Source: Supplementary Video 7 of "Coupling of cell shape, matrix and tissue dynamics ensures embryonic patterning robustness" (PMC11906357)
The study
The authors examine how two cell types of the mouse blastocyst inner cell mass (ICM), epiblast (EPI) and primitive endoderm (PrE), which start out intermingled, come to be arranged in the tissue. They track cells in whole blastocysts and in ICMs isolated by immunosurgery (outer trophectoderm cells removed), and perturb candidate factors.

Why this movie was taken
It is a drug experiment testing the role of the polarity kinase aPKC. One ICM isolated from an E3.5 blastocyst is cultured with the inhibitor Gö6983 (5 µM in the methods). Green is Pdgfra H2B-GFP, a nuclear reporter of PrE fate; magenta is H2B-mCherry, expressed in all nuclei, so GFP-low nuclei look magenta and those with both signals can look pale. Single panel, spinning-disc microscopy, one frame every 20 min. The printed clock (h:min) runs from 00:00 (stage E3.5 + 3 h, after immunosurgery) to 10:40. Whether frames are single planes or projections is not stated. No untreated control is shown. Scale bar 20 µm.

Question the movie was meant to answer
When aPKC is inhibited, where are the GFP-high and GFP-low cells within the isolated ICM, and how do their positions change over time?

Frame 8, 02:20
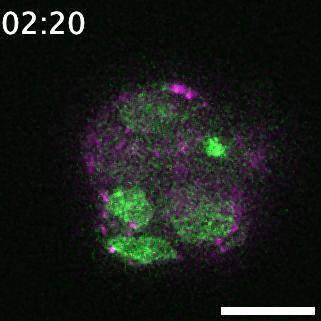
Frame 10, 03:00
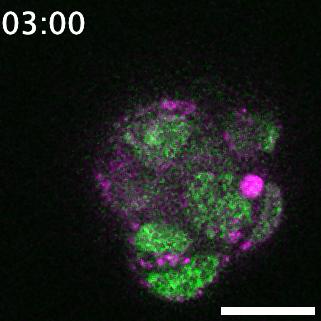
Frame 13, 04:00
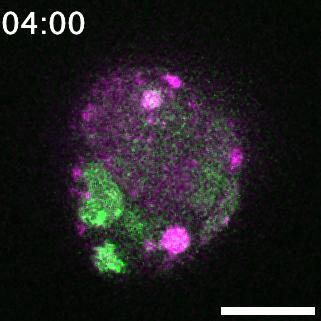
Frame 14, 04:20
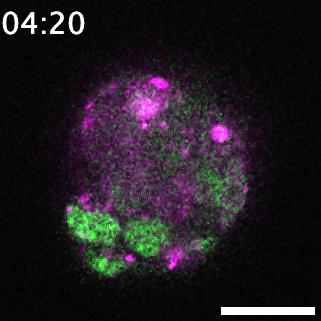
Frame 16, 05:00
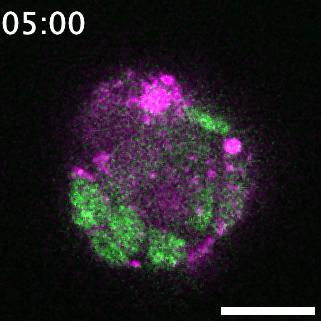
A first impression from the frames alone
Flat surface nuclei twice thicken, coarsen and condense, and the bright marginal nucleus is then no longer seen. Seen: a flat marginal nucleus at 02:20 to 02:40 becomes thicker and mottled at 03:00 and is a line of bright clumps at 03:20, with only dimmer signal there at 03:40. A long flat nucleus at 06:20 to 07:00 becomes broad and coarse at 07:20, a compact clump lies there at 07:40, a lobed mass at 08:00, and it is absent at 08:20. The repeat suggests that loss of flattening may belong to mitotic rounding. Inference: surface PrE cells could hold position in interphase under Gö6983 but fail to keep or restore it through division, for example through altered spindle orientation or failure to re-spread. This would turn a general sorting defect into a cell-cycle-linked retention defect. Death during or instead of mitosis is an equally serious option, particularly for the second event, and neither event shows a daughter pair.

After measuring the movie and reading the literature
Surface nuclei condense, but loss is not shown
Two flat nuclei at the surface of one drug-treated mouse inner cell mass thicken and condense, much as two nuclei do in one untreated mass where cells divide, and in neither treated case does the movie show that the cell or its daughters left the surface.

What cannot be tested comes first. Whether treated primitive endoderm (PrE) cells lose the surface through division needs a z-stack, a death marker and many divisions with and without drug. This movie is one plane of one treated mass, with two events.

In both events (2 of 2) the condensation is real. The first nucleus goes from 14-16 x 6 µm and smooth to 16 x 7 µm, then to a row of separate bright clumps at 03:20, when the movie is sharpest. The second goes from aspect ratio about 2.3 to 1.5, becomes a 7 x 3 µm bar at 07:40, then a lobed, partly saturated mass with fragments at 08:00.

In neither event (0 of 2) is departure from the surface shown. After the first, a compact clump stands on the same flank at 04:00, as far from the centre as before (100 against 99 px) and of telophase size (26 µm2, against 20-28 in the untreated mass). It may be a daughter still at the surface. Against this, 03:40 is empty, the picture changes abruptly before 04:00, and the clump is still condensed 40 min after the first figure, later than in the untreated mass. After the second, the tissue shifts and blurs, so absence at 08:20 says little.

In the untreated mass a flat surface nucleus condenses, separates into two bars and gives nuclei that flatten again at the surface in about an hour; a second case looks alike by eye. Condensing from a flat shape is therefore not peculiar to the drug. The one hint of something else is that the row of chromosomes at 03:20 lies along the surface, which could place a daughter inward; a flat prometaphase would look the same.

The second event is undecided: irregular material in both channels, fragments, no pair and an untracked pale body later make death or failed mitosis about as likely as normal division.

The source paper shows this movie in Extended Data Fig. 4d, with a legend about 'a PrE cell unable to maintain its surface position'. No arrowhead is visible, but the last panels match frames 20, 21 and 24. If the second nucleus is meant, the panel catches division or death. The sorting scores and mutant chimeras do not rest on it. The panel runs at 15 min per frame; the movie and Methods say 20.

Conclusion: probable ordinary mitosis once, mitosis or death once, and no demonstrated loss. Short-interval 3D imaging with and without drug would settle it.

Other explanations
1. Cell-cycle-linked retention defect (first reader), about 0.08. For: the 03:20 row lies along the surface; as a metaphase plate it would send one daughter inward, and the second daughter is never seen. Against: 0 of 2 events shows an internalised daughter; the candidate daughter at 04:00 is superficial; the row could be prometaphase in a flat nucleus.
2. Apoptosis, mitotic catastrophe or shedding, about 0.5 for event 2 and 0.1 for event 1. For: dense lobed mass, fragments, outlying body. Against: no death marker, no tracked link. Bright fragments also lie beside the untreated ICM (01:40-04:00), so this would not by itself be a drug effect.
3. Focus or rotation alone, with no condensation, about 0.03: the clumps are brighter and separate when sharpness is highest (0.197 at 03:20). It remains likely for the disappearance.
4. A different nucleus enters the plane (07:20 -> 07:40, correlation 0.26; or 03:40 -> 04:00), about 0.2 for event 2 and 0.35 for the event 1 candidate daughter.

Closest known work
Nearest, opened: PMC11906357 (source). Same: surface PrE, Gö6983, failure to hold the surface. Differs: it does not link this to division. What would be left as new is that link alone, which 0 of 2 events supports.
PMC11520972 (opened, passages): at the 8-to-16-cell stage all 17 of 17 dnPKCλ couplets divided symmetrically and 0 of 17 showed engulfment. Same pathway and a link of division with position; other stage and lineage. Its direction does not favour inward division after loss of aPKC.
PMC6368326 (opened, passages): Epi/PrE segregation without evidence for E-cadherin; cites Saiz 2013 on aPKC coupling sorting with PrE maturation. Saiz 2013 was not found by my search and not opened.
Abstract listings only: PMC3785970 (spindle orientation and polarity), PMC4696517 (mitotic cells leave confinement and daughters return), PMC6912163 (lumen and EPI/PrE segregation).
No paper found on division-linked loss of surface PrE under aPKC inhibition, in nine title and abstract searches or fewer; this is weak evidence of absence.

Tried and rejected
Half-maximum segmentation caught only part of the fragmented figures at 03:20 and 07:40, so those areas are lower bounds. Integrated intensity was not used as DNA content because of partial segments and saturation (25-36% in event 2). One control segment at 07:00 (106 µm2) merged two nuclei and was discarded. The first drift script failed and was replaced. Videos 2 and 5 gave no nuclear control. A comparison of division angle was rejected: one treated figure and one control pair is not a test. The centroid comparison (99 and 100 px) is two-dimensional and cannot prove identity. Searches in checks returned neighbouring work only.

